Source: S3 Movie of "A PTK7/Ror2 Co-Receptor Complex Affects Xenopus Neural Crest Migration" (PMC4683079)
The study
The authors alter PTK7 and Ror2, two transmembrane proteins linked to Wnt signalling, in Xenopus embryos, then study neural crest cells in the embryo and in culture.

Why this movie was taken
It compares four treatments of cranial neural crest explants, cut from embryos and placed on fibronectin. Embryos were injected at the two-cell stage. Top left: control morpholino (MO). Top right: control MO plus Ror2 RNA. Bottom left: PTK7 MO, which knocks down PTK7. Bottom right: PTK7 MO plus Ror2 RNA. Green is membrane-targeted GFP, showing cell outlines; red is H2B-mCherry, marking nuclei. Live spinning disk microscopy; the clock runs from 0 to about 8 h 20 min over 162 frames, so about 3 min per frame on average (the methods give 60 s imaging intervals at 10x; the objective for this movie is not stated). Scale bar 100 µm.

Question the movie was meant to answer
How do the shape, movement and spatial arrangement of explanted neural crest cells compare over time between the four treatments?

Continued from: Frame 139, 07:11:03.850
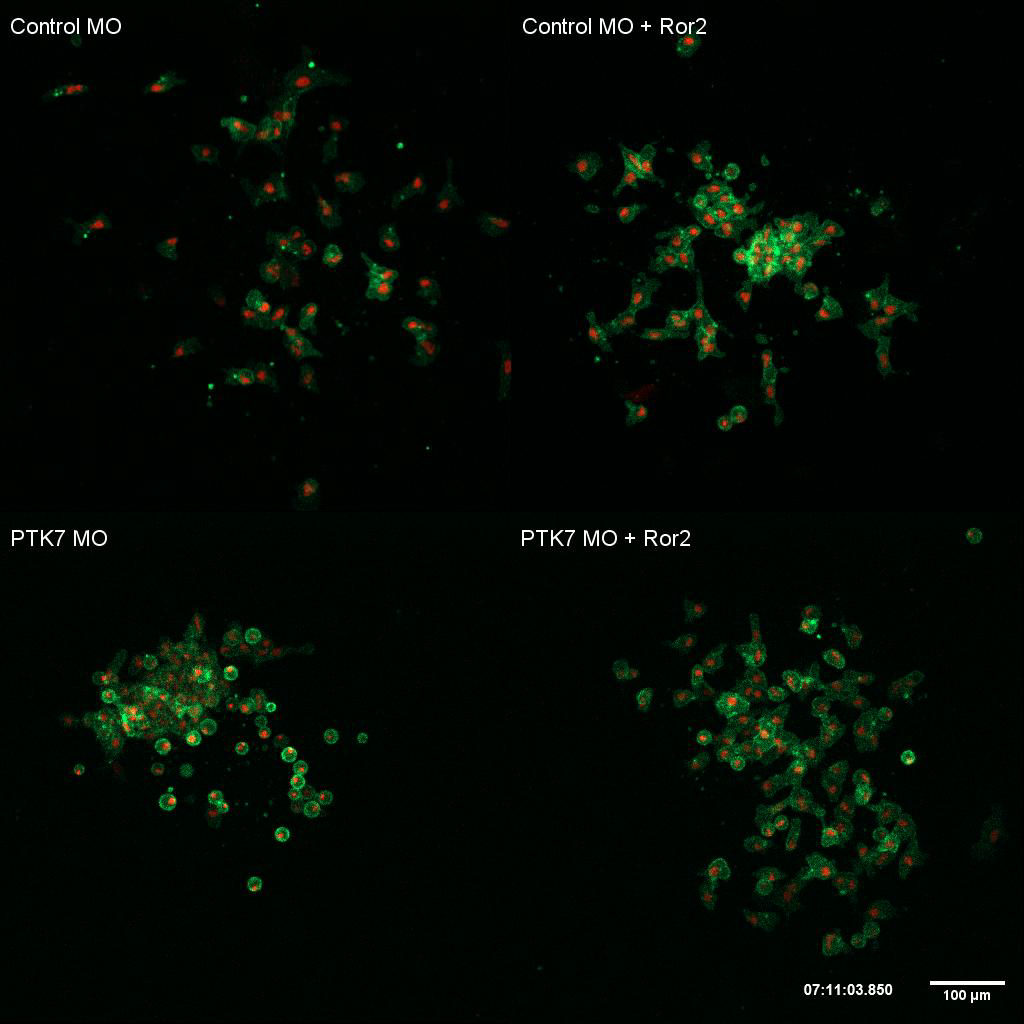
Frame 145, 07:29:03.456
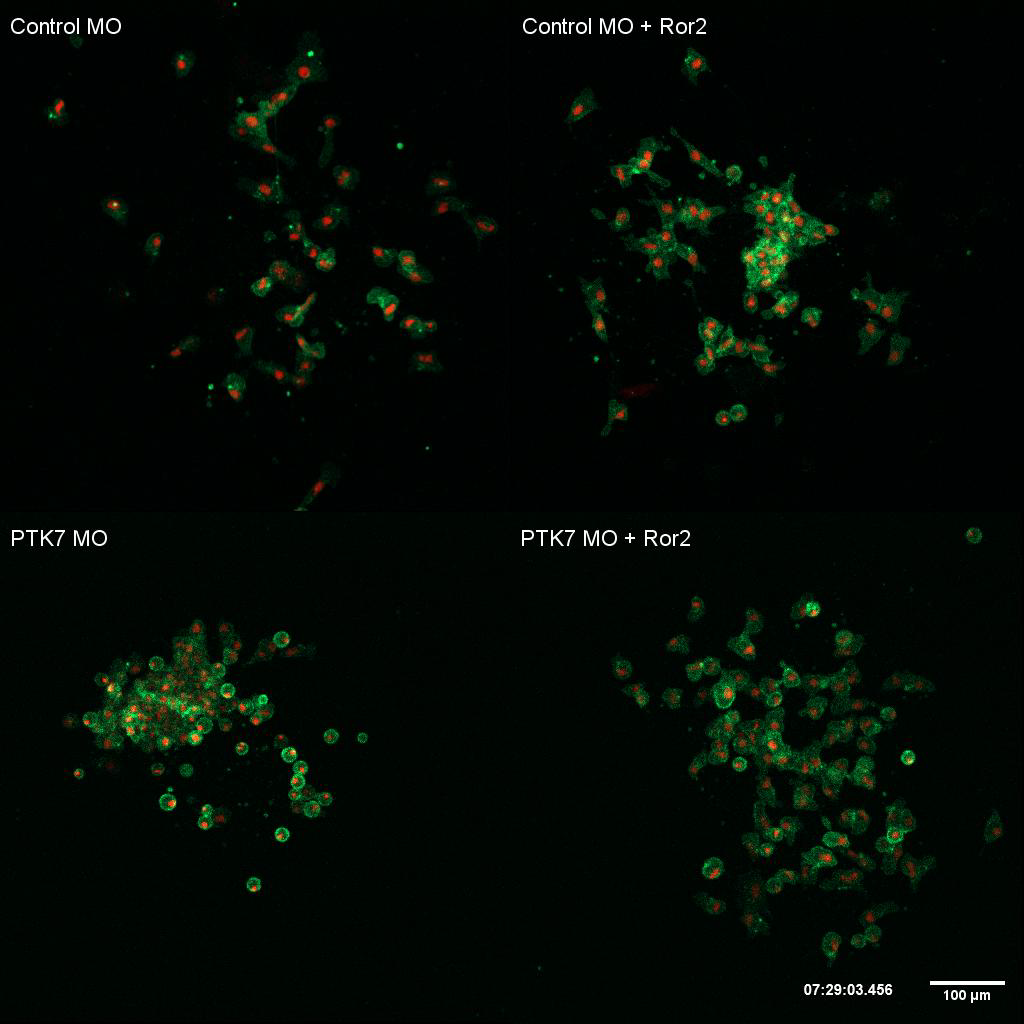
The control plus Ror2 core now recaptures cells it had shed, so the core-lobe separation I described was not final. The rounded upper cluster of the lobe touches the core by about 7:20 and stretches into an arc by 7:23. By 7:26 the arc parts: some cells join the core, which becomes taller and angular, while the rest stay with the looser flank group. A strand linking that group to the outer flank also breaks between 7:20 and 7:23, leaving a spindle-shaped pair. Adhesion probably dominates where cells are crowded, traction where substrate is free: one edge cell crawls about 80 µm outward.

The diverging control pair widens further, from roughly 120 to 175 µm, consistent with persistent outward migration after contact.

The rescued cells (PTK7 MO plus Ror2) shorten many linking strands and spread more evenly, though clusters persist.

The PTK7-depleted core keeps a tall angular projection at its upper margin, and the chain that left it stays spread beside it with a long process. Attachment of these few cells is therefore sustained, while rounded cells still line much of the margin and most free cells remain static.

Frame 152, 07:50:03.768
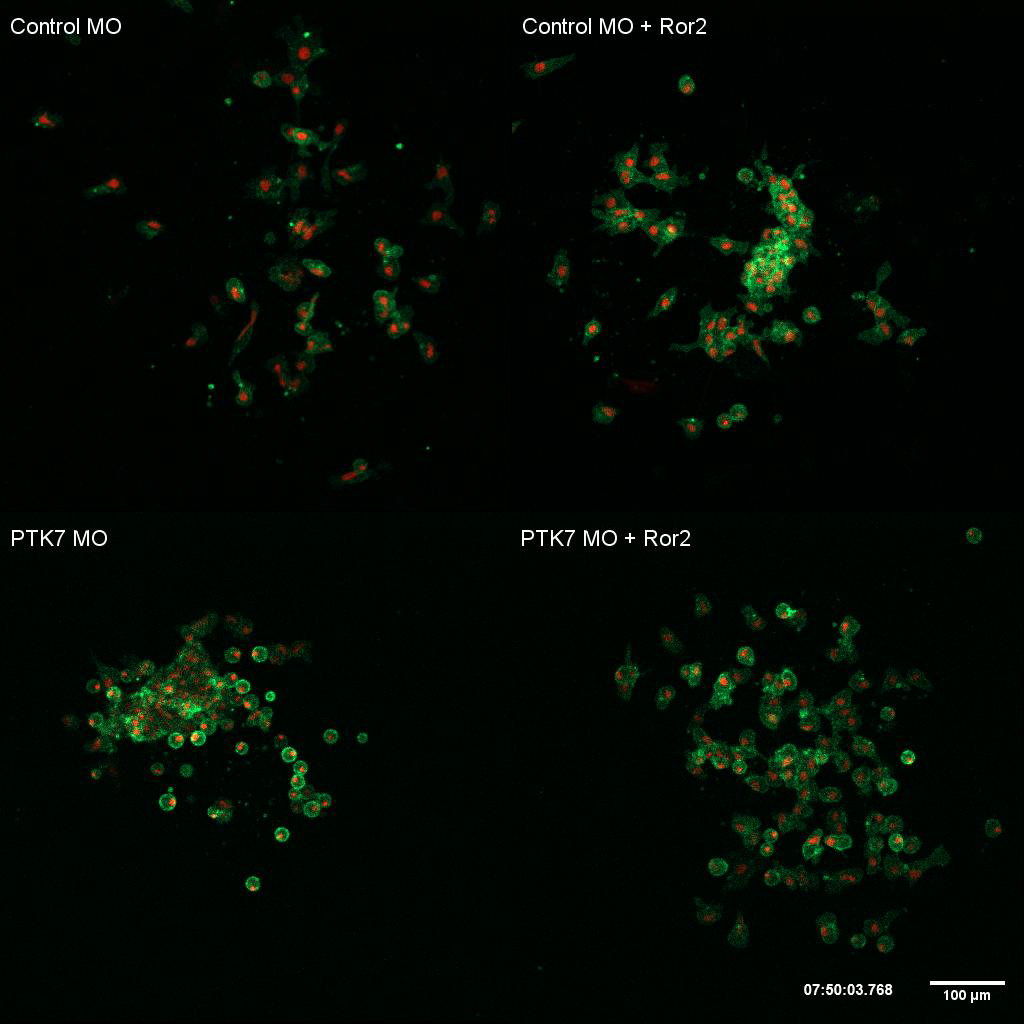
Control plus Ror2 cells keep exchanging neighbours: contacts break where cells face free fibronectin and re-form beside the core. The spindle-shaped flank pair splits by about 7:41 and draws apart from roughly 40 to 90 µm. One cell leaves the inner flank group and crawls down through open space, whereas another stretches from that group, lets go around 7:47 and ends against the core. A cell shed by the lower group reaches the two rounded cells by 7:44, then shifts away, suggesting contact inhibition; its partners stay put, probably too weakly attached to respond. The core narrows into a curved column but still holds.

Control cells remain dispersed and motile, and one member of the diverging pair leaves the field.

The rescued cells (PTK7 MO plus Ror2) reshuffle with little net spread: one outer rounded cell becomes angular while a distant spindle rounds up, so attachment is reversible.

The PTK7-depleted core stays angular and puts out a new thin process at one margin, while the cells beyond its upper margin remain spread. Limited attachment thus continues at the edge; most other free cells stay round and static.

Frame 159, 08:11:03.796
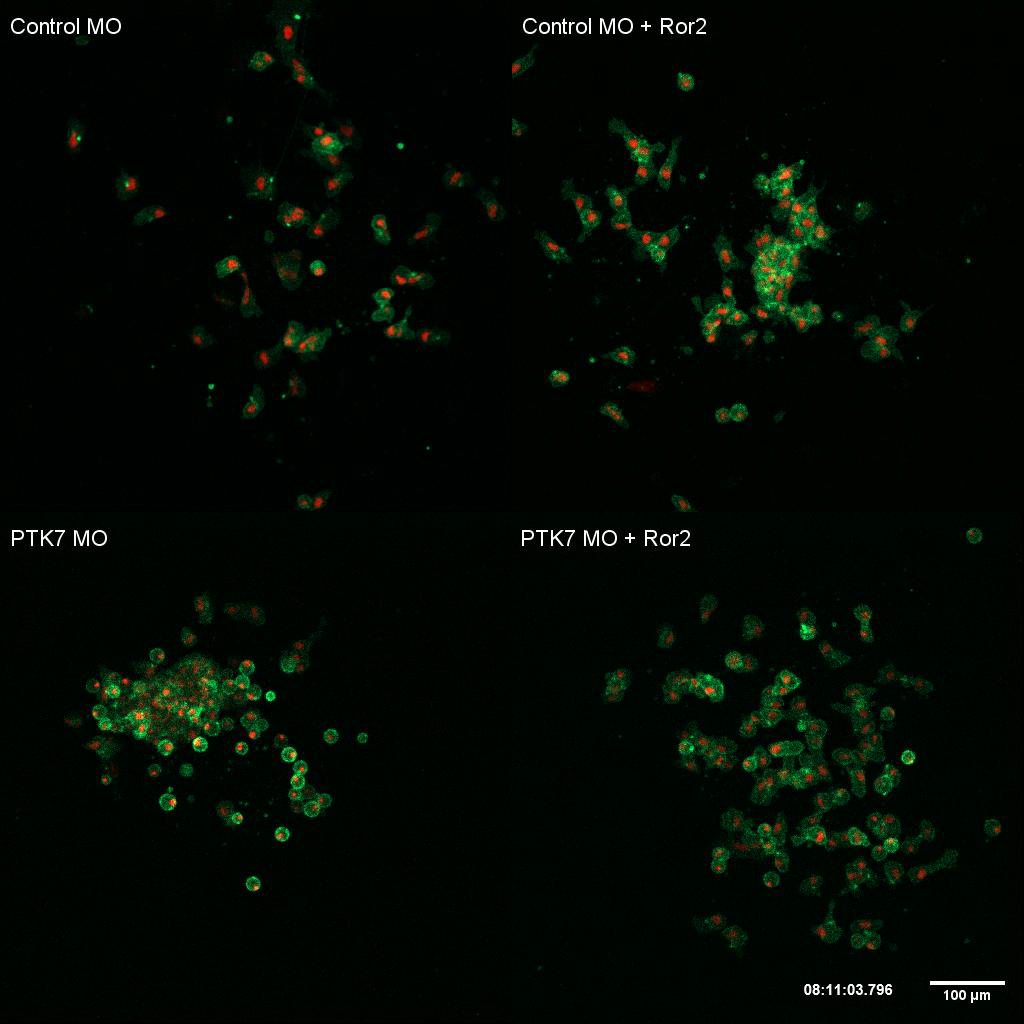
Control plus Ror2 cells still swap partners while free cells keep crawling. The inner flank group splits by 7:59, touches again around 8:05, and by 8:11 has parted into different small groups, so contacts are short-lived. The two separating cells from the outer flank diverge further, from about 90 to 175 µm, and the cell that touched the rounded pair crawls roughly 100 µm away, consistent with contact inhibition followed by persistent migration. Around the core, adhesion wins: nearby cells join its base, and the lower group links to it through a chain.

Control cells remain dispersed, but the outermost one moves inward by about 50 µm and others cluster, so outward bias is no longer uniform.

The rescued cells (PTK7 MO plus Ror2) regroup into clumps within a nearly unchanged footprint.

The PTK7-depleted core rounds up as the cells of its upper projection come away at about 7:56 to 8:02 and are left beyond the margin. Another cell, beside the core, stretches out a process of about 50 µm. A minority therefore attaches and separates, although most stay rounded or packed.

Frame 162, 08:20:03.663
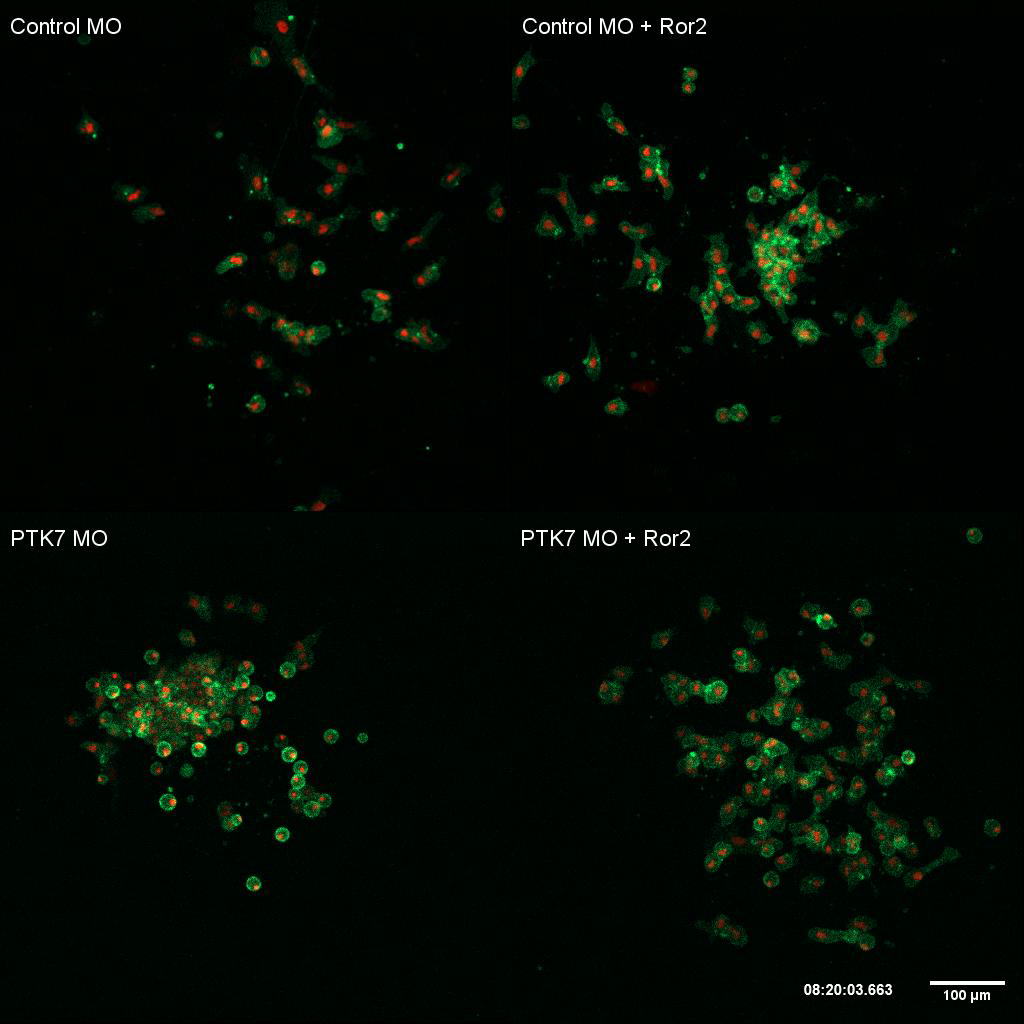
Control plus Ror2 crest cells are still trading adhesion for traction as the movie ends, so the core's recapture of nearby cells was brief. By 8:17 the cells at its base have pulled away as a strand, and by 8:20 a small upper cluster is also nearly free. A flank group first joins up and stretches, then between 8:17 and 8:20 its leading cell breaks away and the others draw together, as expected when a contractile link fails. One isolated cell, rounded since about 7:50 with a single nuclear signal, becomes two smaller cells, each with H2B-mCherry, between 8:11 and 8:14. Together they cover little more area than the mother, so this is very probably a division, and some rounded cells are mitotic rather than poorly attached.

Control cells remain dispersed and elongated. The rescued cells (PTK7 MO plus Ror2) reshuffle contacts within a stable footprint. The PTK7-depleted core hardly changes. In these single explants, Ror2 thus restores spreading and much of the scattering lost with PTK7, although rescued cells stay more clustered than controls; they are also more numerous.

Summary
Neural crest explants disperse when cells grip fibronectin, pull against neighbours and crawl away after contacts break. The labels show membranes and nuclei only, so adhesion, traction and Wnt signalling are inferred.

All four explants began compact. By 1:14 all except the PTK7-depleted one were flattening. Controls opened a notch from about 2:26 that became a cleft by 2:59, broke into islands and single cells by 3:32, and were widely scattered by 5:32, some contacts re-forming and at least two cells leaving the field. Control plus Ror2 cells stayed cohesive longer. Their flanks shed cells from about 3:50 to 4:47, while a dense core contracted around 4:50 to 4:56 and persisted, exchanging cells with its surroundings; one freed cell very probably divided at 8:11 to 8:14. Rescued cells (PTK7 MO plus Ror2) spread strongly by 2:14, fragmented from about 3:59, and formed a loose field of small groups and single cells by 7:11. PTK7-depleted cells stayed mostly rounded around a compact mass to 8:20. A minority attached: one flattened cell stayed spread from about 2:53 to the end, and from about 4:53 marginal cells protruded, a few separating after about 7:05.

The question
Controls become angular or spindle-shaped, crawl singly and scatter (3:59, 5:32). Control plus Ror2 cells take similar shapes and crawl as fast at the edge, but scatter later and keep a core (5:32, 8:20). PTK7-depleted cells stay rounded and clustered, with little crawling apart from a few late spread cells (3:59 to 8:20). Ror2 in depleted cells restores spreading and much of the scattering, though many cells remain rounded or grouped (7:11, 8:20). At the end, the distance from a nucleus to its third-nearest neighbour is typically about 60 µm in controls, 50 in control plus Ror2, 40 in rescued cells and 30 in depleted cells.

The loss of spreading and its rescue are clear here, and a second control and PTK7-depleted pair from the same study shows the same failure to spread over 5 h. The comparison as a whole is answered partly: there is one explant per treatment, starting sizes and cell numbers differ (roughly 65 nuclei visible in the rescued explant at 2:14, 40 in the control), and specificity, mechanism and variability are not tested.

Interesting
1. The PTK7-depleted core shifts roughly 150 µm as one body (0:00 to 5:32), letting go of part of its lower side at about 4:20 to 4:23, while shed cells mostly stay fixed. The shift is clear; its cause is not. Drift or weak traction by a few attached cells could explain it. At higher magnification in the same study, rounded PTK7-depleted cells keep blebbing, whereas controls extend flat protrusions, and later work also describes blebbing after PTK7 loss (PMC8431534). Many rounded cells may therefore be alive but blebbing instead of adhering. Gentle flow, traction force microscopy, actin and myosin imaging and integrin blockade would test this.

2. The control plus Ror2 core contracts within minutes, then repeatedly captures and releases cells. Strong adhesion and contractility could outcompete traction where cells are crowded. I am moderately confident, but larger explant size could suffice. Size-matched explants, cadherin imaging, laser cutting and myosin inhibition would test it.

3. Rescued cells spread as early as controls or more strongly (2:14), yet separate less completely. In other work, PTK7 gathers at crest cell contacts and is needed for contact inhibition (PMC8431534). Ror2 may thus restore spreading without fully replacing PTK7 at contacts; a limiting rescue dose or the greater cell number could look the same. This is tentative. Ror2 dose series, size-matched replicates, and paired-cell collision assays with adhesion measurements would distinguish these.

